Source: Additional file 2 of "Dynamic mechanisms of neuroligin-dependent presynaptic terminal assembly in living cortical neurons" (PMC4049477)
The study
The authors use short- and long-term live confocal imaging of cultured rat or mouse cortical neurons to study how presynaptic proteins behave where axons meet a partner, either HEK293 cells carrying synaptogenic adhesion proteins or other neurons.

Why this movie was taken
It is the neuron-to-neuron example, with no HEK293 cell. Neurons were imaged at 7 to 10 days in vitro, at 32°C. The axon expresses synaptophysin-GFP (green), which labels synaptic vesicle protein and the vesicles that transport it. A different neuron expresses RFP (magenta), showing its cell body and dendrites; green over magenta can look white. Single panel. Several short sequences (one frame per 10 s for 7.5 min) are joined end to end, separated by gaps of 1 to 2.5 h, so expect jumps in the picture. The printed clock gives time since imaging began, not since contact, from 0 h to 9 h. Scale bar 10 µm.

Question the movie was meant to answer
How does synaptophysin-GFP in the axon behave, over minutes and over hours, where the axon contacts the other neuron and elsewhere?

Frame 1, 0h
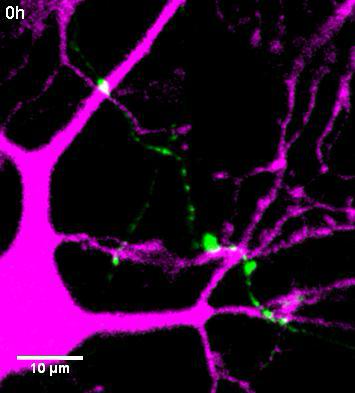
An axon from one cortical neuron threads across the dendrites of another, and we are watching how it distributes its synaptic vesicle material. Synaptophysin is a vesicle membrane protein made in the cell body and carried down the axon by microtubule motors in small vesicular packets. In cultured neurons generally, these packets move both ways, pause, and can be captured where adhesion molecules bind axon to partner, so a bouton reflects a balance of arrival, retention and loss. The movie probes that balance over minutes and hours, at contacts and between them.

At 0 h the axon has already concentrated synaptophysin-GFP unevenly. Its largest clusters, about two to three micrometres across, lie against the RFP neuron's dendrites: on the thick upper dendrite, on either side of a dendritic branch point, and along a lower branch. A smaller cluster touches a thin dendrite near the soma. Between contacts, the axon carries only small, dim puncta strung along its path, probably transport packets or small vesicle pools; a still frame cannot say which are moving.

These look like established presynaptic accumulations, but their age is unknown, and overlap with RFP shows proximity, not a functional synapse. The faint strands may belong to one branching axon or several.

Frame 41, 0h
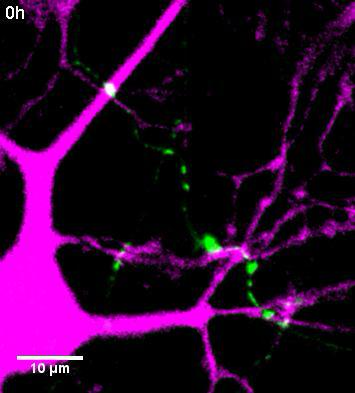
Over these several minutes the axon holds its large vesicle accumulations in place while the smaller material between them keeps rearranging. The clusters at the thick upper dendrite, beside the branch point and along the lower branch all persist at similar size, and the slight shift of the upper one follows its dendrite. The small cluster near the soma also stays.

Between contacts, synaptophysin-GFP is less settled. The streak on the bridging axon shrinks to a compact spot, the puncta below it change spacing and brightness, and faint signal comes and goes on the side strand leading toward the thin dendrite. This suggests that many of the small puncta are mobile packets that pause and move on. Their identities and directions cannot be followed here, and focus drift, which also dims the distant dendrites, may explain some of the fading.

The contact clusters probably retain vesicles by tethering, though steady brightness could equally hide balanced arrival and departure.

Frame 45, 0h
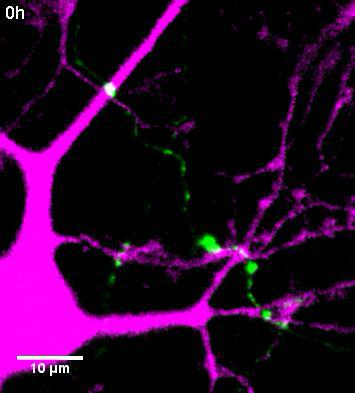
Within roughly 40 seconds, the axon again shifts its small synaptophysin-GFP pools while its large contact accumulations stay anchored. On the bridging axon, the lower punctum advances about 1.5 µm toward the big cluster beside the branch point, mostly in one late step, and signal spreads into a streak around the bend above. Stop-and-go movement of this kind fits motor-driven packets that pause and restart, though exchange between neighbouring packets could look similar.

The small accumulation near the soma is less secure than I suggested earlier: it dims against the dendrite, and by the end a separate punctum lies about 2.5 µm away along its strand. A vesicle packet may have left a weakly holding site, but it appears too late to confirm departure, and a focus change could contribute.

The large clusters neither visibly shed material nor grow, so any exchange there is small relative to their pool. Whether the advancing punctum will be captured remains open.

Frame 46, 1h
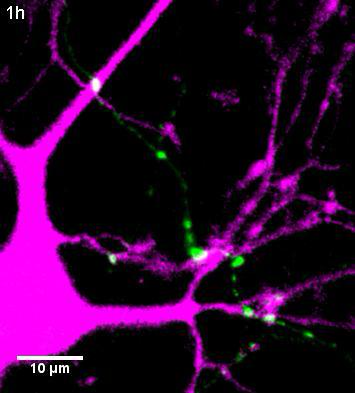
Across the gap of about an hour, the axon keeps vesicle material at the same main contacts while redistributing it between and around them. The accumulation on the thick upper dendrite stays at its crossing point, and the pair on the lower branch persists, with the outer one brighter. At the branch point, the large cluster is now smaller and closer to the dendrite, with synaptophysin-GFP trailing up the adjoining axon. This could be material leaving, packets arriving, or a pool stretched as axon and dendrite shift; the gap hides which.

Between contacts, the bridging axon runs straighter and carries a compact bright punctum near its bend, while new puncta occupy the strand beyond the lower branch. Probably packets moved in or merged, but none can be matched to earlier ones.

The site near the soma still holds a compact accumulation, so the earlier dimming was not a lasting loss. Persistent sites therefore do not imply fixed contents.

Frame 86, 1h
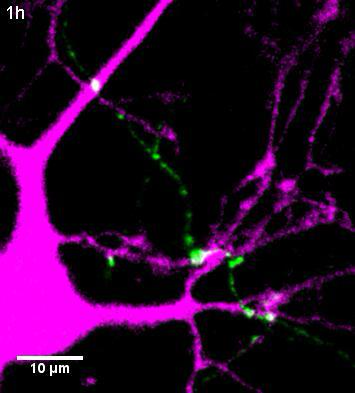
The axon is sharing vesicle material along its length while its main contact sites hold their places. Synaptophysin-GFP fills in a thin, continuous bridge over the dendrite between the two branch-point accumulations, and the beaded segment from there to the lower branch becomes more continuous. This supports one axon linking these sites en passant, so packets could pass between them, although crossing neurites remain possible.

On the bridging axon, the compact pool near the bend breaks up over the later minutes into several smaller, dimmer puncta spread along the process. Having no visible RFP partner, it was probably a temporary pause site, although an unlabelled partner could be there. The material trailing above the branch-point cluster also thins, and a bead in it draws nearer the cluster midway. Some may have joined that pool, but the cluster's brightness cannot confirm it.

The accumulation on the thick upper dendrite keeps its position but shrinks by about 15% in area, while the lower-branch pair barely changes. A stable address therefore need not mean a constant amount, though slight defocus could contribute. The accumulation beyond the branch point bends and stretches without dispersing, so retention does not require a rigid shape.

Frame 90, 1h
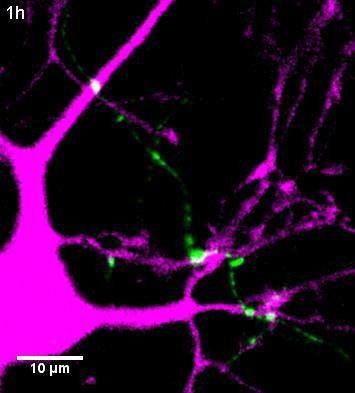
The axon keeps reshuffling its small vesicle pools within about 40 seconds, while its contact accumulations hold their material. On the bridging axon, a discrete punctum below the bend is gone within the first 10 seconds or so. Synaptophysin-GFP then looks more continuous in the stretch just above the branch-point cluster, and the puncta upstream of the bend draw out into a streak. The missing punctum may have run toward the cluster or dispersed, but its path was not captured.

Beyond the lower branch, the axon gains signal late: faint beads give way to a brighter streak a few micrometres long. Probably one or more packets entered this stretch, perhaps elongated or strung closely together, although a small focus change could reveal material already there.

The accumulations on the thick dendrite, at the branch point and on the lower branch neither grow nor shrink clearly. Nearby traffic therefore need not alter a contact's pool measurably, whether packets pass it or exchange in small amounts.

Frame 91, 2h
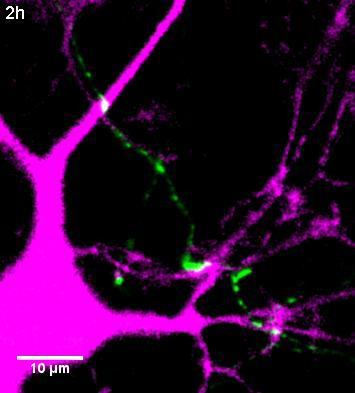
Across this gap of about an hour, the partner neuron changes shape while the axon keeps its main contact accumulations. The edge of the RFP soma advances about 3 µm toward the near-soma accumulation, and the fork of the thick dendrite lies about 12 µm from the cluster there instead of 14 µm. Either the fork moved outward or the contact slid along the shaft.

At the branch point, synaptophysin-GFP draws into a crescent as the trail above it thins. The accumulation beyond elongates and bends, with beads leading toward the lower branch, where the inner cluster dims but the outer persists. Packets may have joined, left or passed through these pools, but the gap hides the route. The upper bridging axon carries a chain of puncta and again has a compact pool at its bend, so this is probably a recurrent stopping place. A thin RFP process now lies close beside the axon here, which weakens my earlier suggestion that the bend lacks a partner.

Near the soma, the accumulation sits off the dendritic shaft beside a small RFP spot, perhaps a spine or filopodium, though movement of either neurite or a focus change could produce this arrangement.

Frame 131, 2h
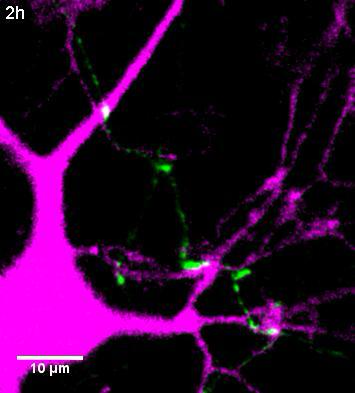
Over these several minutes the axon clears most of the small vesicle pools from the stretch below the thick dendrite, and the accumulation at the crossing stays in contact but neither stays still nor keeps its full size. It slides roughly 0.8 µm along the shaft toward the dendrite's fork, mainly in the first half, and its area on the dendrite falls by nearly a fifth. Packets probably moved along the axon, possibly into the pool at the bend, which persists and spreads sideways, although a focus change could add to the fading.

The same stretch changes from nearly straight to bowed as the cluster slides, and the thin RFP process beside it bows with it. Slack or pull in the axon can therefore shift a contact cluster a little along its partner without detaching it, although a shared neighbour could pull both.

The faint side strand from the bend toward the near-soma accumulation becomes clearer. A similar faint strand leaves the bend on the opposite side, so this may be a second neurite crossing here as easily as an axonal branch point. In worm axons, synaptic vesicle packets often pause at branch points (PMC11234195), which could explain a recurrent pool. The branch-point cluster and its partner beyond keep their places.

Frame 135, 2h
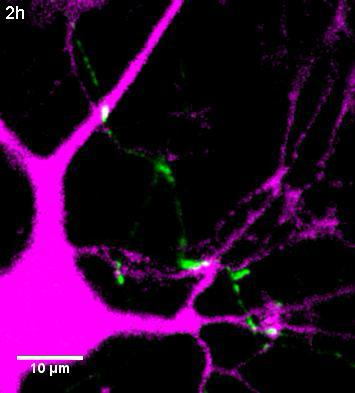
Within about 40 seconds the axon begins to export vesicle material from the pool at the bend, while its contact accumulations hold. The pool first loosens from a compact bar into a diffuse patch. Synaptophysin-GFP then appears just below it and stays there, drawing the pool out about 2 µm along the axon toward the branch-point cluster. This fits packets leaving a pause site, and supports temporary storage there rather than stable capture. The axon itself could also have shifted or tilted, since the displacement is short.

Further down the same stretch, the puncta fade without a clear gain in the branch-point cluster, so they may have dispersed, moved on or slipped out of focus. On the thin strand leaving the lower branch, the elongated signal retreats to a single spot near the contact, probably through packet movement of unresolved direction.

The accumulations on the thick dendrite, on both sides of the branch point and on the lower branch keep their size and place, so release at the bend is local, not an axon-wide mobilisation.

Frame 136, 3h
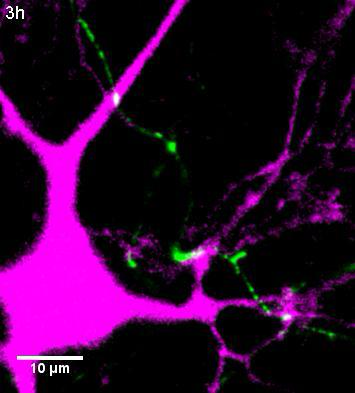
Over this gap of about an hour the axon keeps its contact accumulations even as the partner neuron beneath them is remodelled. Relative to its parent shaft, the RFP branch swings roughly 2-3 µm toward the soma and stands more upright, and the synaptophysin-GFP clusters on both sides of it move with it. The thin RFP process that had spanned continuously from the soma to this branch point is now visible only as fragments, so it has probably retracted, thinned or left focus. The near-soma accumulation that lay along it is no smaller, so vesicle retention there does not track the visible amount of partner process.

The lower-branch contact stays with its own dendrite, and the axon between them becomes straighter and longer. The clusters are therefore probably held by axon-dendrite adhesion, though shared mechanical pull could contribute.

The pool at the bend, which looked as if it was dispersing, is compact again, with puncta strung back toward the thick dendrite and little below. It was probably refilled or regathered. Beyond the thick dendrite and past the lower branch, the axon carries brighter beads, perhaps newly arrived packets or segments in better focus. The inner lower-branch cluster shrinks to small beads while the outer one persists, so neighbouring sites differ in retention.

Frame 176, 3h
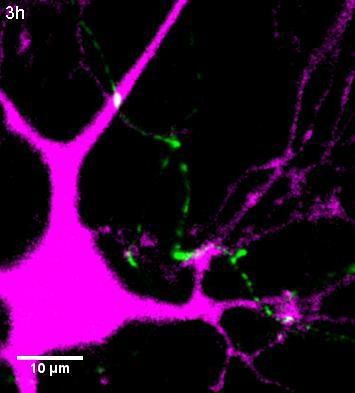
Over these several minutes the axon passes waves of vesicle material across its contact on the thick dendrite and releases material from the bend. On the far side of the dendrite, bright streaks run up to the crossing twice in the first half. After the second, synaptophysin-GFP lengthens the cluster and then appears just past it within about 20 seconds, heading for the bend. Packets have probably passed through this contact toward the bend.

The cluster also seems to keep some of this material. Its swelling after the first wave is lost within about a minute, but after the second its area on the dendrite stays about 20% above the starting value, while total synaptophysin-GFP in the field falls. A small tilt or focus shift could add to this, but local retention of passing packets is the simplest reading. The streaks thin later to faint beads.

At about the same time as the second wave, the bend pool draws out and, over some 10-20 seconds, signal spreads about 8 µm down a nearly empty segment, as packets leaving a refillable pause site would. Separate puncta remain there and the bend regains a brighter pool. The branch-point cluster does not grow despite the new material beside it, so arrival nearby does not guarantee capture.

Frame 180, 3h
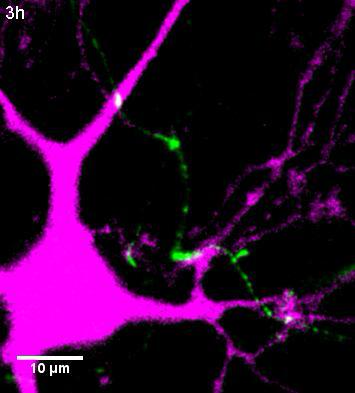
The axon is probably passing vesicle material through its contact on the thick dendrite and toward the bend, while the anchored accumulation there stays the same. A short stretch of synaptophysin-GFP abuts the far side of the crossing at first and then fades. About 20 seconds in, signal brightens just past the crossing; by the next time point it has gone, and the streak entering the bend is stronger. One packet covering that 7 µm or so in 10 seconds would move at roughly 0.7 µm/s, within the range of fast axonal transport, though unrelated fluctuations could mimic the sequence.

The bend pool ends rounder and fuller. Below it, the bright punctum and streak break into dimmer beads, and the spot on the side strand disappears in the first 10 seconds. Some of this material may have joined the bend, but no path was resolved. The branch-point, lower-branch and near-soma accumulations hold, so nearby traffic again leaves the retained pools visibly unchanged.

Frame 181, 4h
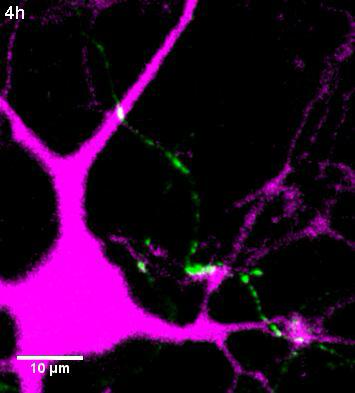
Across this gap of about an hour the axon keeps all its main contacts, but redistributes vesicle material within and between several of them. The accumulation on the thick dendrite holds its crossing point. The bend pool, round and full before, now lies as a streak about 4 µm long along a straighter axon, so its material has probably spread along the shaft, perhaps partly because the axon was pulled straight.

Beyond the branch point, the elongated accumulation has resolved into two separate spots, and the thin synaptophysin-GFP bridge over the dendrite is mostly gone. The pool may have split, or an angled segment may have shifted in focus. The inner lower-branch cluster, reduced to beads at the start of the 3 h sequence, is larger again, so its earlier shrinkage was reversible and was not evidence of a lastingly weaker site.

Near the soma, the rod that extended past the RFP process is now a compact spot on it, while the small punctum already present on the strand leading toward the bend is brighter. Material may have shifted between these neighbouring pools along one strand, but the gap hides any exchange.

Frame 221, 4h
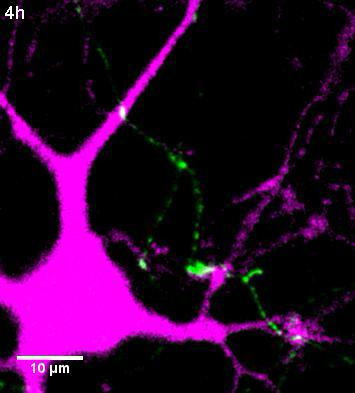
The axon keeps its contact accumulations over these several minutes while vesicle material shifts at the bend and along the strands that meet there. The streak at the bend gathers early into a compact pool and stays so, with fainter signal reaching back toward the thick dendrite, so the spreading seen after the gap was reversible.

A beaded strand linking the bend to the near-soma accumulation shows faintly midway, fades, then returns more clearly, along the route seen in earlier sequences. It is therefore a lasting process with intermittent cargo, though focus could reveal the same beads. Whether it is a branch of this axon or a second neurite passing through the bend remains open.

Beyond the branch point, the two spots become joined by a curved band of synaptophysin-GFP, so my suggestion that this pool had split now looks less likely than a bent segment partly out of focus. The streak trailing into the branch-point cluster breaks into spaced beads, and midway one bead drifts 1-2 µm away from the cluster rather than into it. The cluster's outer end becomes thicker, but its total area stays near 7 µm², so it was probably reshaped rather than enlarged by capture.

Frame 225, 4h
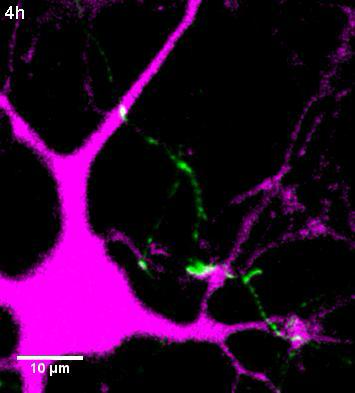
The axon keeps its anchored vesicle pools unchanged for another 40 seconds or so, while smaller packets regroup on both sides of the bend. Between the thick dendrite and the bend, scattered synaptophysin-GFP first forms a near-continuous streak, then resolves into one compact punctum where a fainter one sat at the start, as if packets had gathered at a pause site. Below the bend, spaced beads become a streak of about 7 µm reaching down from the pool, with a gap before the last bead above the branch-point cluster. Material probably spread out of the bend or bunched behind a pause, but no packet's direction is resolved.

On the side strand, the beads fade, a thin streak about 7 µm long then extends from the bend, and 10 seconds later only a bead near the bend and a faint one farther along remain. Packets probably ran through this stretch between time points, though focus flicker could contribute.

Beyond the thick dendrite, a faint streak ends about 2 µm nearer the crossing, yet the accumulation there does not grow. Approach to a contact again does not amount to visible capture.

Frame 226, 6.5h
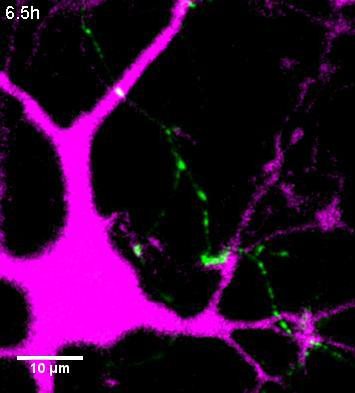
Across this gap of 2.5 h the axon keeps the addresses of most of its contact accumulations but loses vesicle material from several. The cluster on the thick dendrite keeps its crossing yet is about a quarter smaller than before the gap, while the near-soma accumulation is no smaller, so bleaching alone is unlikely to explain the loss. It lies about 10 µm beyond the RFP neuron's apical fork, compared with 14 µm at 0 h, so the contact follows the dendrite only approximately: the fork has moved outward past it or the cluster has slid. The branch-point cluster persists, flatter, slightly smaller and closer to its dendrite.

Beyond the branch point, the hooked accumulation has broken into small beads plus a separate short streak. Its vesicles probably dispersed along the axon, though a tilted segment could look depleted. I grouped this pool with the anchored ones; over hours it now appears less stable.

Between the thick dendrite and the bend, only a faint thread remains, while compact puncta occupy the stretch below. A bright synaptophysin-GFP spot now sits farther out on the thick dendrite, near where one appeared only briefly late in the 4 h sequence. The near-soma accumulation survives although its RFP process looks fragmented and the soma edge is now only about 2.4 µm away.

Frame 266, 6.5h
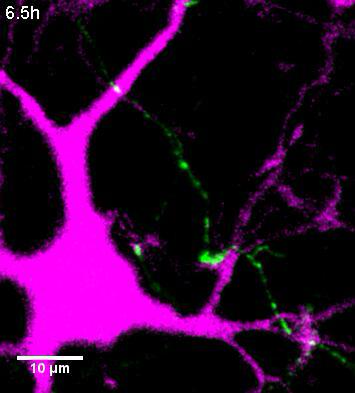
The axon holds its remaining contact accumulations over these several minutes while small vesicle pools move in and out of the stretches between them. The branch-point cluster keeps its place and swells by about 15% for the middle three to four minutes, as synaptophysin-GFP on the incoming axon becomes continuous with its outer end. By the end its area is back near the starting value, although the outer end looks thicker. Packets may have joined this contact only briefly before moving on; temporary reshaping or focus could look similar.

Upstream, the faint thread between the thick dendrite and the bend regains beads, while a punctum below the bend fades late and leaves a gap. The brightest punctum there barely moves, so pausing can last minutes outside the main contacts.

Beyond the branch point, a thin strand intermittently links the short outlying streak to the axon, then its terminal spot fades. I called that streak separate; it more likely lies on a short side branch or a bent segment, with cargo visiting it.

The new spot farther out on the thick dendrite persists, which favours a retained pool over a passing packet.

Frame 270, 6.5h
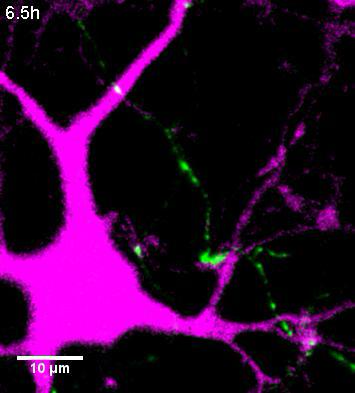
The axon regroups its small vesicle packets over about 40 seconds, again without visibly changing its main contact accumulations. Below the bend, the brightest punctum stays put, but synaptophysin-GFP gathers into a streak just below it and then into a second bright spot about 3 µm away, while the stretch leading to the branch-point cluster dims. Packets probably bunched behind or beside a paused one; whether they came from upstream or back from the cluster is unresolved.

At the thick dendrite, a short tail on the far side of the crossing disappears while the compact pool persists. The tail may have merged into that pool or moved away.

Beyond the branch point, the outlying side branch ends with a brighter outer streak and a fainter link to the axon, consistent with cargo moving outward. This appears only at the last time point, when dendrite outlines also change, so a focus shift could contribute.

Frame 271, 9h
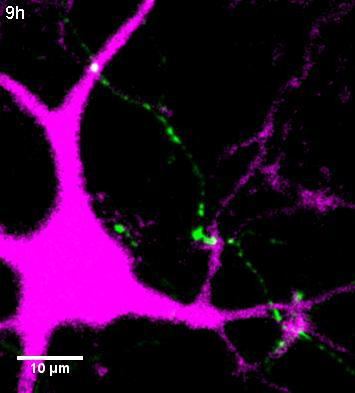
Across this second gap of 2.5 h the axon keeps its longest-lived contacts, but they do not gain material together. The accumulation on the thick dendrite is compact and about as large as it was in the 6.5 h sequence, now under 9 µm beyond the fork. The branch-point cluster loses some of its area, with a rounder outer end and a separate spot over the dendrite, and a bright punctum about 4 µm up the incoming axon. Only the near-soma accumulation looks fuller and trails beads, although its RFP process remains fragmentary and the soma edge has come within 2 µm. Vesicle supply is therefore not rising evenly along the axon, although focus could differ between sites.

Upstream, the nearly empty thread is again a beaded chain, so that stretch had not lost its capacity to carry cargo. Beyond the branch point, the former hooked pool has not re-formed: only small beads remain and the outlying streak has dimmed.

At the lower branch the inner cluster persists while the outer signal is rearranged into several spots, so my early view of the outer site as the better retainer no longer holds.

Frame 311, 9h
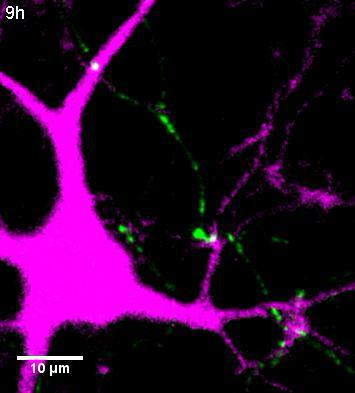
Over these several minutes the axon keeps its long-lived contact accumulations, while the site near the soma spreads its vesicle material into a short chain. There the main spot becomes smaller as a second bead brightens beside it about midway and then persists, so some of the pool has probably moved along its strand. Faint synaptophysin-GFP farther along the soma edge suggests this strand continues, though focus may reveal it.

At the branch point, the punctum on the incoming axon lengthens and briefly almost joins the cluster, then stands apart again. The cluster does not grow, so approach again does not show capture. Beyond it, beads briefly gather into a short streak next to the dendrite, well short of the former hooked pool. Past the lower branch, signal brightens midway and then fades, as passing packets would.

Above the bend, puncta converge and merge as the thread upstream thins, a direct case of small pools combining away from a main contact. The faint strand from here toward the outer thick dendrite and the one toward the near-soma site now meet the axon several micrometres apart. A second neurite that runs along this axon for a short distance and then leaves it fits that arrangement well, though two branches remain possible.

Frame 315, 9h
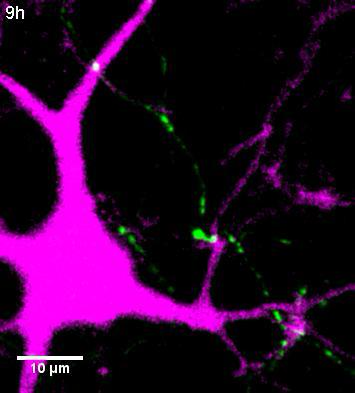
The axon keeps moving small vesicle packets along several strands over this last 40 seconds or so, while its contact accumulations hold. On the far side of the thick dendrite, a bead about 3 µm from the crossing disappears as signal appears 7-8 µm out. This suggests cargo moving away from the contact, although two unrelated packets could give the same picture. The pool at the crossing stays unchanged.

On the faint strand between the bend and the outer thick dendrite, an elongated spot brightens over the last two time points, so this process probably carries packets too. Below the bend, a bead fades, while the punctum nearer the branch-point cluster stays. Near the soma, the chain remains in place, so its spreading was not immediately reversed.

Across 9 h, the most durable accumulations lie against the dendrites, while material between them turns over within seconds to minutes. Durable does not mean constant: the thick-dendrite pool now covers about 40% of its 0 h area and the branch-point pool about three quarters. The lost hooked pool shows further that proximity alone does not guarantee retention.

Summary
An axon supplies presynaptic sites with vesicle protein by motor-driven transport, and a lasting accumulation requires retention or balanced exchange. At 0 h the axon already holds large synaptophysin-GFP accumulations against the RFP neuron's thick dendrite, on both sides of a branch point and along a lower branch, with a smaller one near the soma. Within each short sequence these mostly keep their address, while small puncta between them appear, vanish, merge or spread within seconds to minutes. Over hours the two main pools keep their place but shrink: the thick-dendrite pool to about 40% of its starting area, the branch-point pool to about three quarters. The near-soma pool fluctuates instead and spreads into a chain at 9 h. Between 4 and 6.5 h the hooked accumulation beyond the branch point breaks into beads and does not recover. A persistent spot appears farther out on the thick dendrite at 6.5 h; its later fate is probably out of view. The partner changes too: its soma edge advances about 6 µm toward the near-soma site, a branch swings with its clusters, and a thin process from the soma fragments between 2 and 3 h.

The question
The movie answers this partly. Over minutes, contact accumulations are largely stable and material elsewhere is mobile, although contacts also change: the thick-dendrite pool loses area during the 1 and 2 h sequences and gains about 20% as packets pass in the 3 h sequence, and the branch-point pool swells for a few minutes at 6.5 h. Over hours, position persists better than content. The axonal bend also holds material for minutes. In other cultured neurons, vesicles are exchanged continuously between boutons (PMC2908741), which would fit stable sites with changing pools. The movie does not establish contact-induced assembly, lasting capture or synaptic function. The main sites predate imaging, gaps hide key changes, the brightest pools are clipped, bleaching and focus may contribute to fading, and unlabelled partners are invisible. Local differences between sites argue against bleaching as the whole cause.

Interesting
1. The bend is a recurrent stopping place. Faint strands leave it on both sides from 0 h onward, toward the outer thick dendrite and toward the near-soma site, so a second neurite crossing or running briefly with the axon is at least as likely as an axonal branch point. Such vesicles are known to pause repeatedly at particular axonal sites before synapses form (PMC3103415). Confidence is good for recurrence and low for its cause. A cytosolic axon fill, microtubule labelling and faster imaging would test it.

2. Contacts follow the dendrite, but not rigidly. The branch-point clusters move with their branch, whereas the thick-dendrite cluster slides about 0.8 µm within minutes at 2 h, and its distance from the fork falls from about 14 to 9 µm over 9 h. Adhesion probably tethers the two neurons while allowing slip or while the dendrite is remodelled. Confidence is good for the distances and moderate for adhesion. Gently displacing the dendrite with fixed marks along its shaft, with and without disrupting candidate adhesion proteins, would test it.

3. Neighbouring sites differ in fate: the hooked pool disperses, the thick-dendrite pool more than halves, the branch-point pool loses about a quarter, and the near-soma pool persists although the RFP process beside it fragments. Local scaffold, adhesion or postsynaptic differences could set retention. Confidence is good that pools diverge and low about the cause, as tilt or focus may exaggerate it. Three-dimensional imaging with active-zone and postsynaptic markers, plus photobleaching to measure exchange at each site, would help.

